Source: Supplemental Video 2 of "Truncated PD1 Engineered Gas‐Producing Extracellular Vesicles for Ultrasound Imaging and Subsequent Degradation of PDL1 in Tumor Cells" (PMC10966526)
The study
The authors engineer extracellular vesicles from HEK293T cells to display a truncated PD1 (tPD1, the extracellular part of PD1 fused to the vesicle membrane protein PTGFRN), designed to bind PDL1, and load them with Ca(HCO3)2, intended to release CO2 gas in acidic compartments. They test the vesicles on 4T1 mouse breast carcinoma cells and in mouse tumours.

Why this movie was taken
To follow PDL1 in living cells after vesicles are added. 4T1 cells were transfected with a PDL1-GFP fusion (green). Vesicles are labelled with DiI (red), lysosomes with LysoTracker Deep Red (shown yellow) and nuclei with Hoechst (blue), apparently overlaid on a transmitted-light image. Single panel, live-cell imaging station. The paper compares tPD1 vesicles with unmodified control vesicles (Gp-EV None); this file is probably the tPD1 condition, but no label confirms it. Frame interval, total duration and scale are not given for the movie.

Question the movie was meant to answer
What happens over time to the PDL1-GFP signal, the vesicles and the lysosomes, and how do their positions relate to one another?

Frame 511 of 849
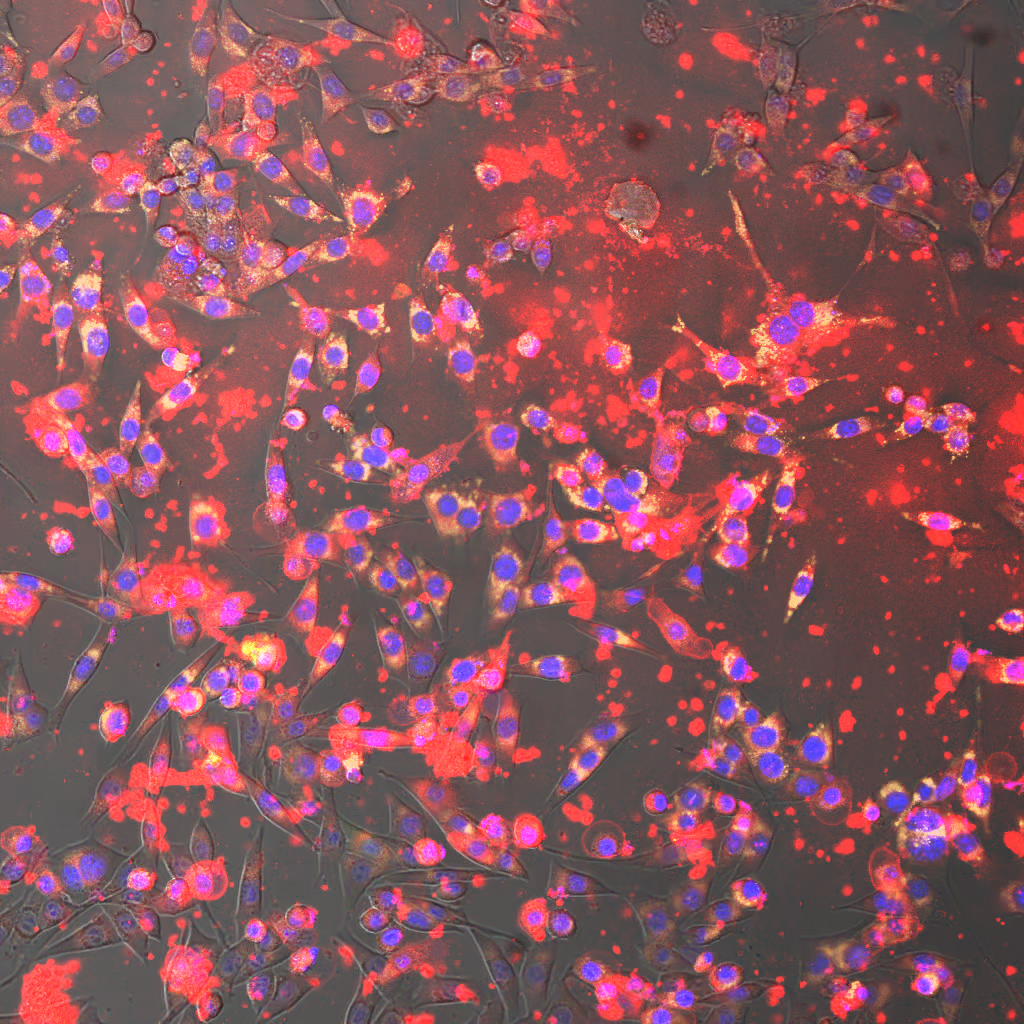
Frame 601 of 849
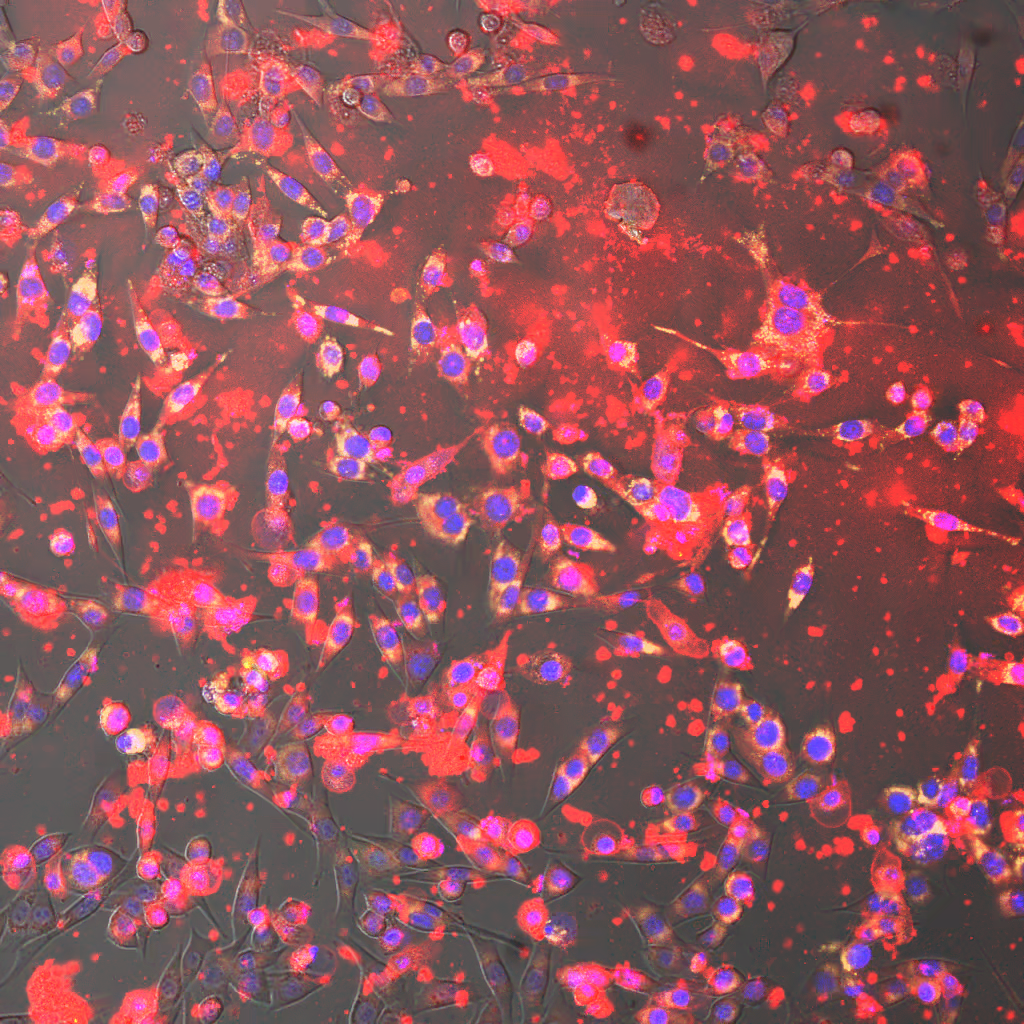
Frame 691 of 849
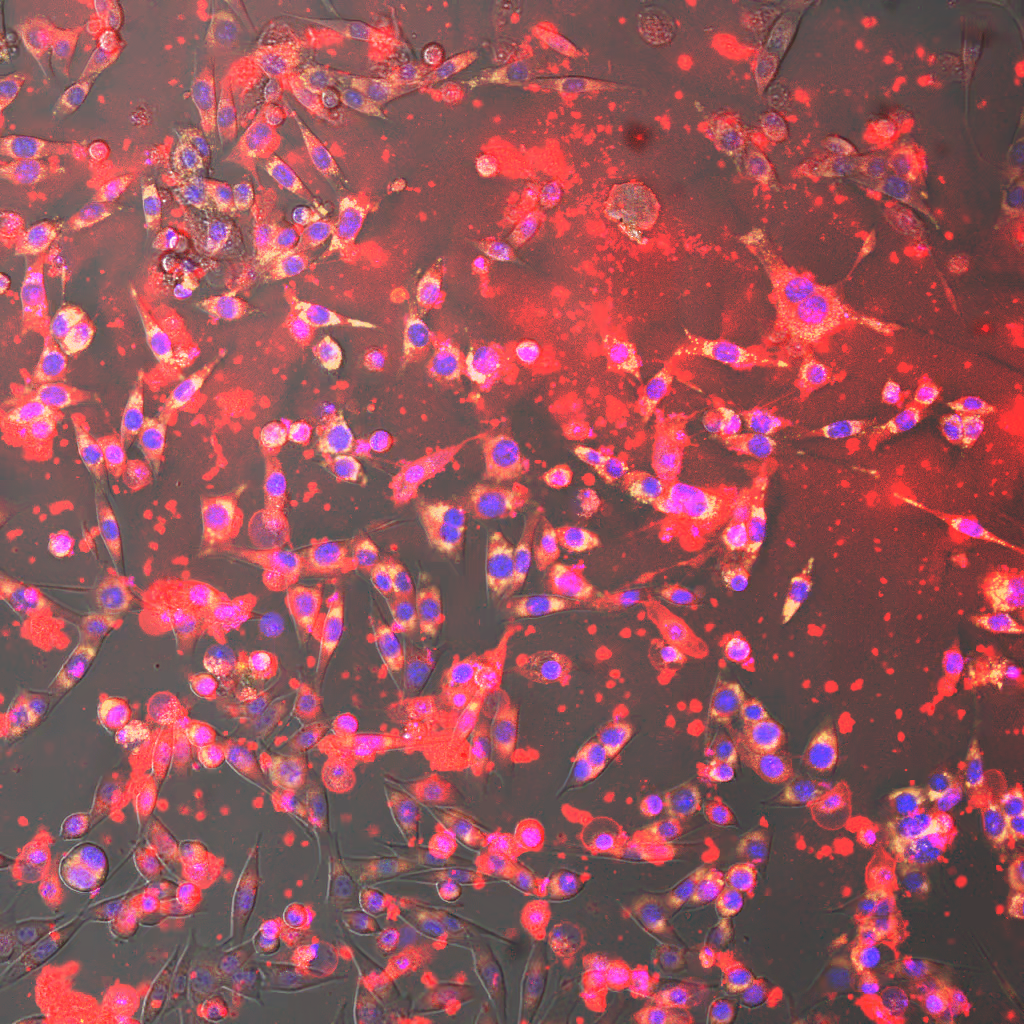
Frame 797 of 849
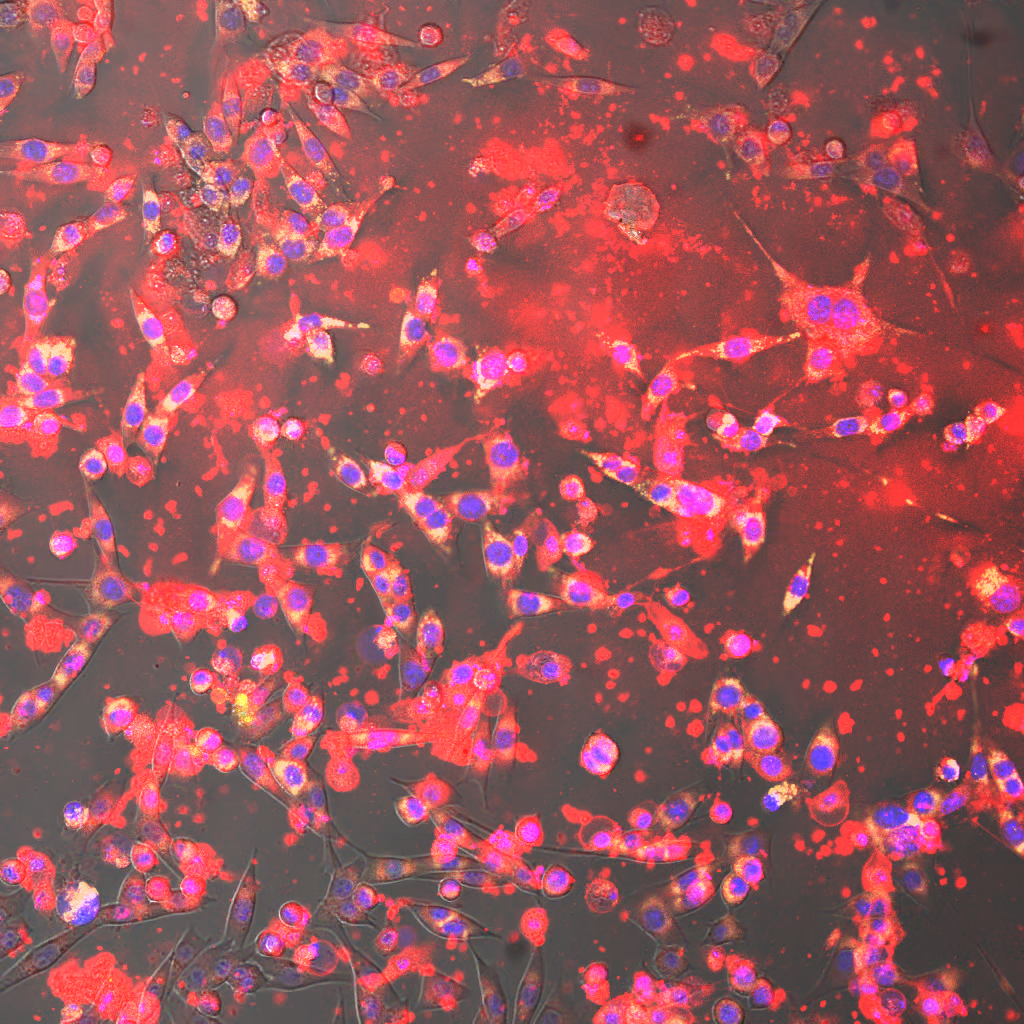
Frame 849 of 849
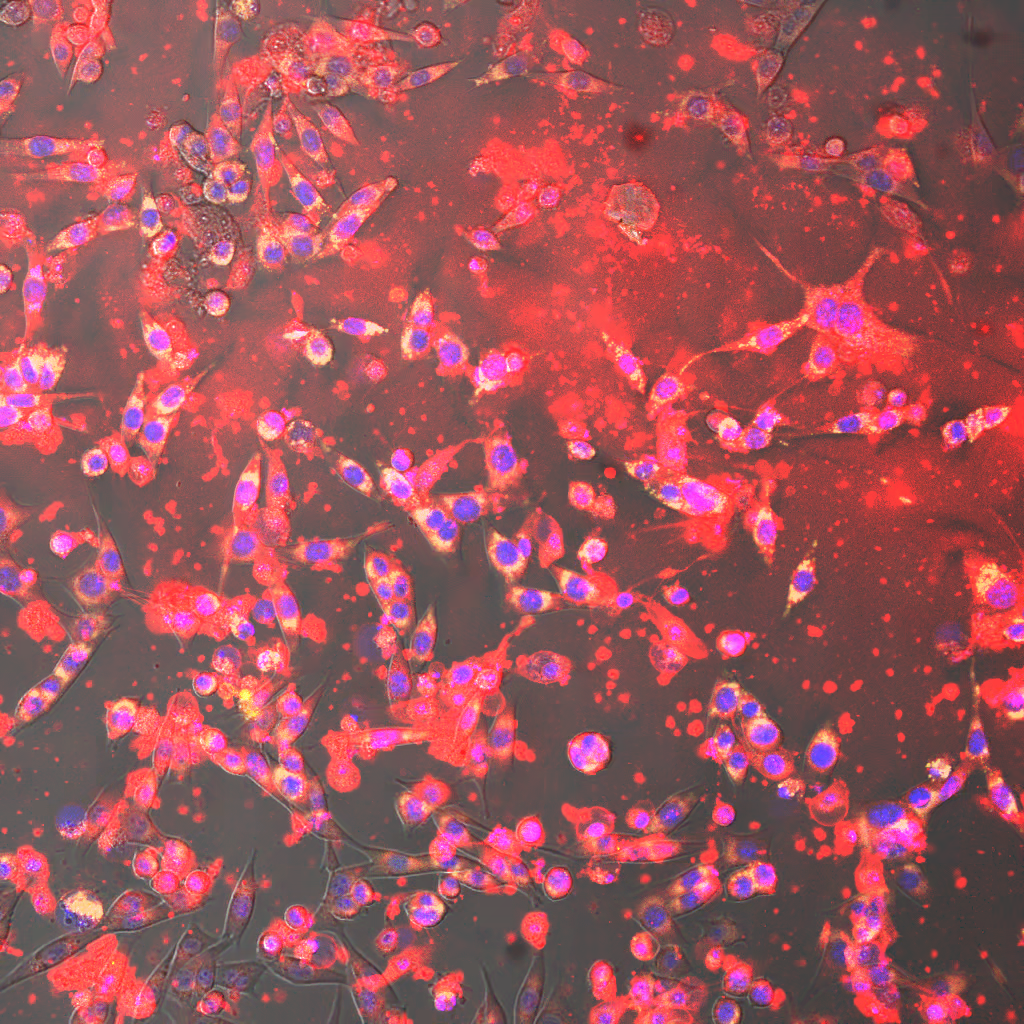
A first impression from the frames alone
Failing cells repeatedly gather one mixed-signal mass at a pole before their nuclei fade or swell. Seen: in three separate cells without visible PDL1-GFP, a compact whitish mass sits beside a displaced nucleus. Then the first cell becomes granular, the second gains a pale Hoechst disc, and the third loses most nuclear signal while the mass remains. Established: cytoplasm and organelles can condense and autofluoresce during death. Inference: a shared ordered death path, perhaps collapse of lysosome- and DiI-rich organelles to one side, is more informative than unspecific lysis. The mass might be misread as PDL1 co-localization, although these cells show no prior GFP.

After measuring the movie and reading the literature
Some dying tumour cells show one dye-filled cap
In many, but not all, of the dying mouse breast cancer cells recognised here, lysosome dye packs into one cap beside a condensed nucleus that often later swells into a pale disc; live cells and control-vesicle cells show such caps too, so it looks like ordinary cell death.

The first reader proposed that failing cells gather one mixed mass at a pole before the nucleus fades or swells. The scene is real, the generality is not. Of 13 dying or ballooned cells I recognised in this movie, 10 show the polar mass and 3 do not clearly: one blebs and becomes granular without it, and two are DiI-rimmed balloons. Most of the 10 were found through the mass, and three searches meant to be blind to it failed or were insensitive, so no rate can be given.

In the large lower-left cell the change takes one image interval: round at 745, blebbing with a compact cap at 755. Cap area rises from 187 to 504 pixels; nuclear contrast rises to 153, then falls to 73. At 387,635, Hoechst area grows from about 430 to about 1,300 pixels as it pales; a cell near 90,800 does likewise. The measurement failed in the other two cells tried. By eye about 6 of the 10 swell.

The mass need not be mixed. Its colour is that of LysoTracker in living cells plus Hoechst blue, not DiI, though saturated red hides any DiI. Living spread cells also carry one-sided caps.

The second movie matches the control-vesicle row of Figure 6G. One control cell runs cap, displaced nucleus and swollen pale nucleus; another is at the end stage at frame 5. Many control cells form caps yet keep compact nuclei. So the pattern is not specific to tPD1, and a cap does not foretell swelling.

The best account for the ten cells is apoptosis-like death, then secondary necrosis or nuclear decondensation. Shape supports it; caspase activity, membrane integrity, cargo effect and imaging stress are untested and cannot be tested here. Nearest in print is PMC10042736, where dying 4T1 cells condense and then expand chromatin through calcium and Padi4. PMC3972681 reviews organelle relocation in apoptosis, but describes lysosomes as smaller and more numerous, not as one mass. What is left is a description of the lysosome dye during a known kind of death.

The source paper does not describe these deaths: Figure 6G,H follows GFP cells, and S10 reports unchanged survival. The practical lesson is modest: in rounded cells, lysosome-coloured cytoplasm may mark condensation or death, so co-localization there needs a death marker.

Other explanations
1. Padi4/calcium nuclear expulsion, a special form of the best explanation: about 25% for the swelling cells. For: described in dying 4T1 with condensation then fast chromatin expansion; pale disc beside cell body. Against: no histone, Padi4 or calcium data; plain swelling looks alike; not all caps lead to discs.
2. Vesicle cargo (CO2, calcium) causes these deaths: about 7%. The control carries the same cargo, so it excludes only tPD1 specificity. Against: caps and a pale-disc cell at control frame 5; 24 h survival unchanged in S10; 84,873 had little DiI before death.
3. Two or more death types (capped/condensed and DiI-rimmed balloon): about 40%, compatible with the best explanation. For: cap-less balloons and 370,370. Against: balloons could be later stages whose caps dispersed, as 175,700 hints.
4. Out-of-focus neighbouring debris: under 3% for the followed cells; the cap forms inside the cell and moves with it.
5. Autofluorescence contributes: about 15%; not separable in a saturated overlay, colour favours LysoTracker.
6. PDL1-GFP co-localization: under 3%; green is explained by the LysoTracker display colour.

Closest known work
Nearest: PMC10042736 (opened at passages): apoptotic 4T1 cells form apoptotic bodies, condense, then expand chromatin in a caspase-, calcium- and Padi4-dependent way. Same: cell line, condensation then chromatin-area increase. Differs: H2B-GFP, drug-induced, mechanism tested; no lysosome cap in the passages read. Left as new: only a description of LysoTracker packed at one pole while this happens, in 10 selected cells.
PMC3972681 (opened): organelles are relocated stereotypically in apoptosis; mitochondria form dense perinuclear masses, Golgi dense aggregates. It reports lysosomes as smaller and more numerous, not one mass, which does not match directly.
PMC5713361 (opened at passages): rounding, blebbing, apoptotic microtubules, secondary necrosis in culture; no lysosome cap in passages read.
PMC12317086 (abstract only).

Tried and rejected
Three mass-blind searches: first useless (dark corner, tile glitch at 275), second insensitive, third failed its positive control but led to cap-less cells. DiI unmixing impossible with saturated red. Cap counting mixes live and dead cells. Nuclear area failed in 2 of 4 cells and in 84,873. My first draft's implication that every recognised death had the cap is withdrawn after a check. Debris and GFP readings rejected. Literature searches on phototoxicity, secondary-necrosis imaging and organelle ejection found nothing closer.

